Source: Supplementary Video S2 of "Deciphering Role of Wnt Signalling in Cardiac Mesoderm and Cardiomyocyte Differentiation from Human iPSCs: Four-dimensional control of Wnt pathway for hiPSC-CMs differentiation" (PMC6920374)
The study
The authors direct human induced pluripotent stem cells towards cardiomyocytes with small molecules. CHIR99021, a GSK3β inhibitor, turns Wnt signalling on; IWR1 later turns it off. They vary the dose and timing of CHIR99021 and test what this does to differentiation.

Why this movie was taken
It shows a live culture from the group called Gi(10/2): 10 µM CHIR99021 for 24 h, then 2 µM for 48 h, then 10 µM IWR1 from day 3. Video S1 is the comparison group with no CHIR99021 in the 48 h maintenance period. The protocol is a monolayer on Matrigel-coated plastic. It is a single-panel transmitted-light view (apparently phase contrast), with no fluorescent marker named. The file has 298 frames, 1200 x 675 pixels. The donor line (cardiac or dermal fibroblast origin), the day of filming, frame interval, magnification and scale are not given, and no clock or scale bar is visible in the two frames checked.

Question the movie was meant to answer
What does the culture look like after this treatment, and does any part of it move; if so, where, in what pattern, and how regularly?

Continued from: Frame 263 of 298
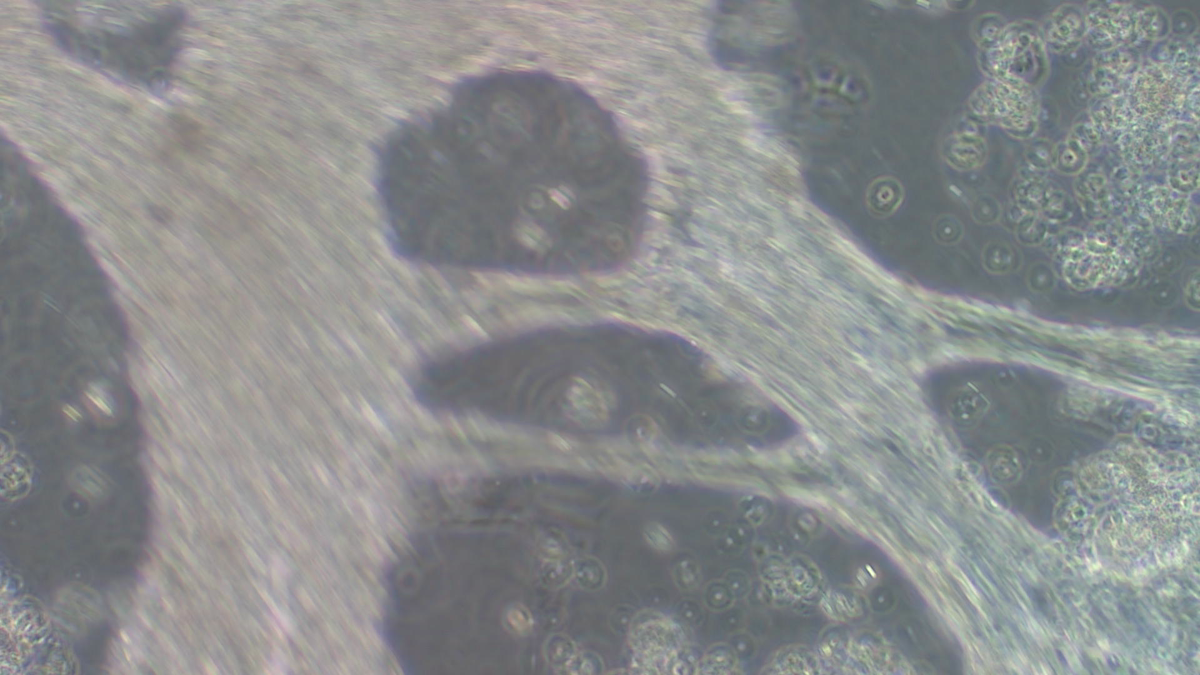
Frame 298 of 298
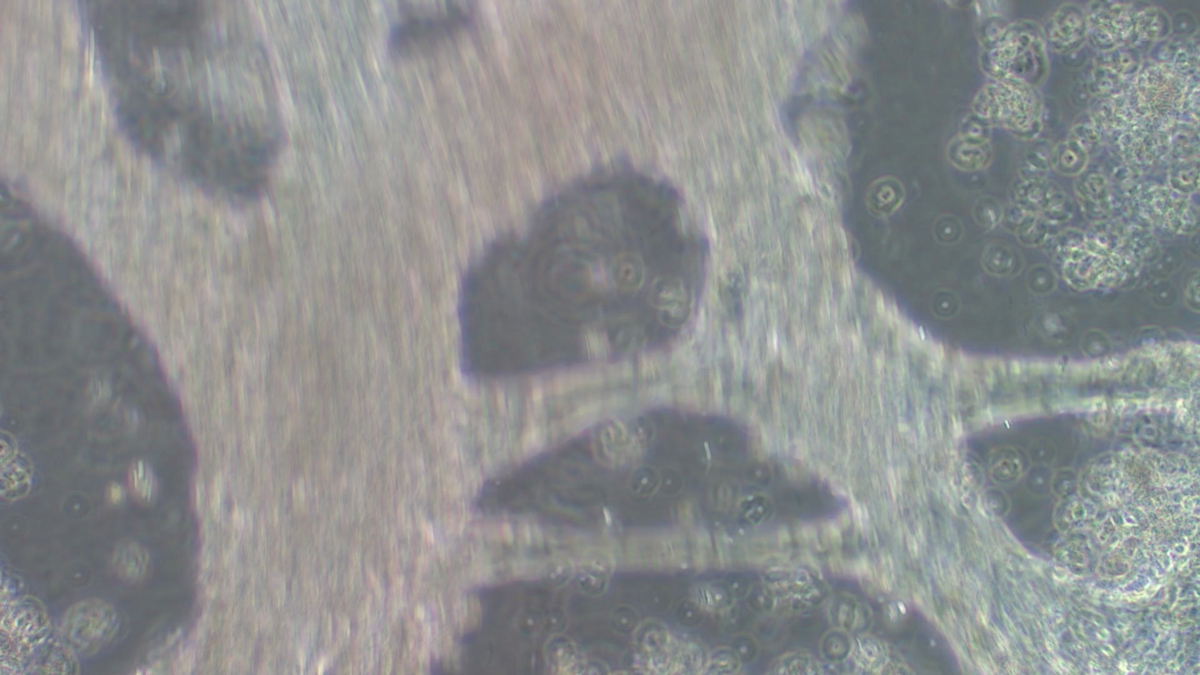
The network is starting another beat as the movie ends, after one more full cycle and the return stroke of the next. At the matching phase 19 frames earlier, gap shapes and position are almost identical, so across roughly fifteen beats the sheet shows no missed beat, fatigue or tearing.

The onset shows how force enters. In five frames the central gap's upper rim rises about twice as far as its lower rim, and the strand below the lens-shaped gap rises less still. The gap's right shoulder lifts first, skewing its outline and opening it by about 40%. Pull therefore probably arrives from above, slightly to the right, before leftward transport follows, as in the earlier loops.

On the way down, the upper rim drops first, so local recoil again precedes bulk return.

This supports regular, coordinated, cardiomyocyte-like contraction in a suspended, partly anchored network. It cannot show pacemaker location, beat rate, or whether the CHIR99021 maintenance dose caused it.

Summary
This human iPSC-derived sheet behaves like a mechanically joined cardiac network. Thick bands and thin bridges surround cell-poor gaps, and the network beats while attached rounded cells stay in place. Frames 1–20 trace the first loop: left, down, right, then up and back to the left, almost to the starting place and shape. From frame 69 the same loop is clearly repeating. The tissue makes 16 passes through frame 298, about 18.7 recorded frames apart, with no missed beat.

Each beat starts with a fast right-and-up stroke, probably contraction mostly above the view. It stretches the central gap by roughly 30–45%, its upper rim leading. Local shape recovers before the slower bulk return, probably relaxation with elastic recoil. The rise takes seven or eight frames and the return about eleven, and the tissue never fully stops between beats. The right-hand strands move least, suggesting anchorage. At matching phases through frame 298 the network keeps nearly the same shape, without visible tearing or fatigue. Loose cells do drift, so these are successive beats, not a replayed clip.

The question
The movie answers the question of appearance and motion clearly. The culture is a thick, perforated network that beats as one connected tissue in a repeated loop. The central tissue travels about a tenth of the field's width and nearly a third of its height; the right-hand strands move less. The rhythm is very even: a frame seems to be missing after every four or five, and once these gaps are counted, successive beats differ by only about 1–2%. The same gaps explain the sudden large steps, which are not bursts of force.

Beat rate is unanswered without a frame interval. Cardiomyocyte identity is strongly suggested but unmarked. The field in Video S1, without maintenance CHIR99021, also beats: about three small contractions in 50 frames, confined to a band and its strand, with shifts below 1% of the field's width, and flat cells fill the spaces between. Maintenance is therefore not required for beating. The larger motion here could reflect more muscle, or simply tissue that has come off its substrate; one field of each, of unknown scale and age, cannot decide.

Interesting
First, the tissue follows a loop instead of retracing its path, and the upper rim leads both stretch and recoil. Regions may activate in a fixed order, or uneven stiffness and tethering may bend the path. In other hiPSC-cardiomyocyte sheets, the order in which regions began contracting did not simply follow the spread of excitation, and the pacing site changed the direction of motion [PMC7511828]. The loop is certain, its cause only moderately so. Calcium or voltage imaging with displacement mapping, during pacing from different sites, would separate these.

Second, the network slides over attached cells and seems suspended between anchors, so self-generated tension may have lifted and perforated the original monolayer. In other work, monolayers on rigid surfaces contracted in several phases while substrate-free ones gave simple twitches [PMC9299844], so one smooth loop per beat fits a largely detached network. I am fairly confident of the sliding, less of the origin. Earlier time-lapse, z-stacks and laser cutting of a right-hand strand would test it.

Third, rounded cells persist in the gaps; some stay attached, others drift or are reshaped between beats. They may be dying cells or non-cardiac survivors, with beating helping to dislodge them. Confidence is low. Viability dye, cTnT staining, and tracking with and without blebbistatin would help.

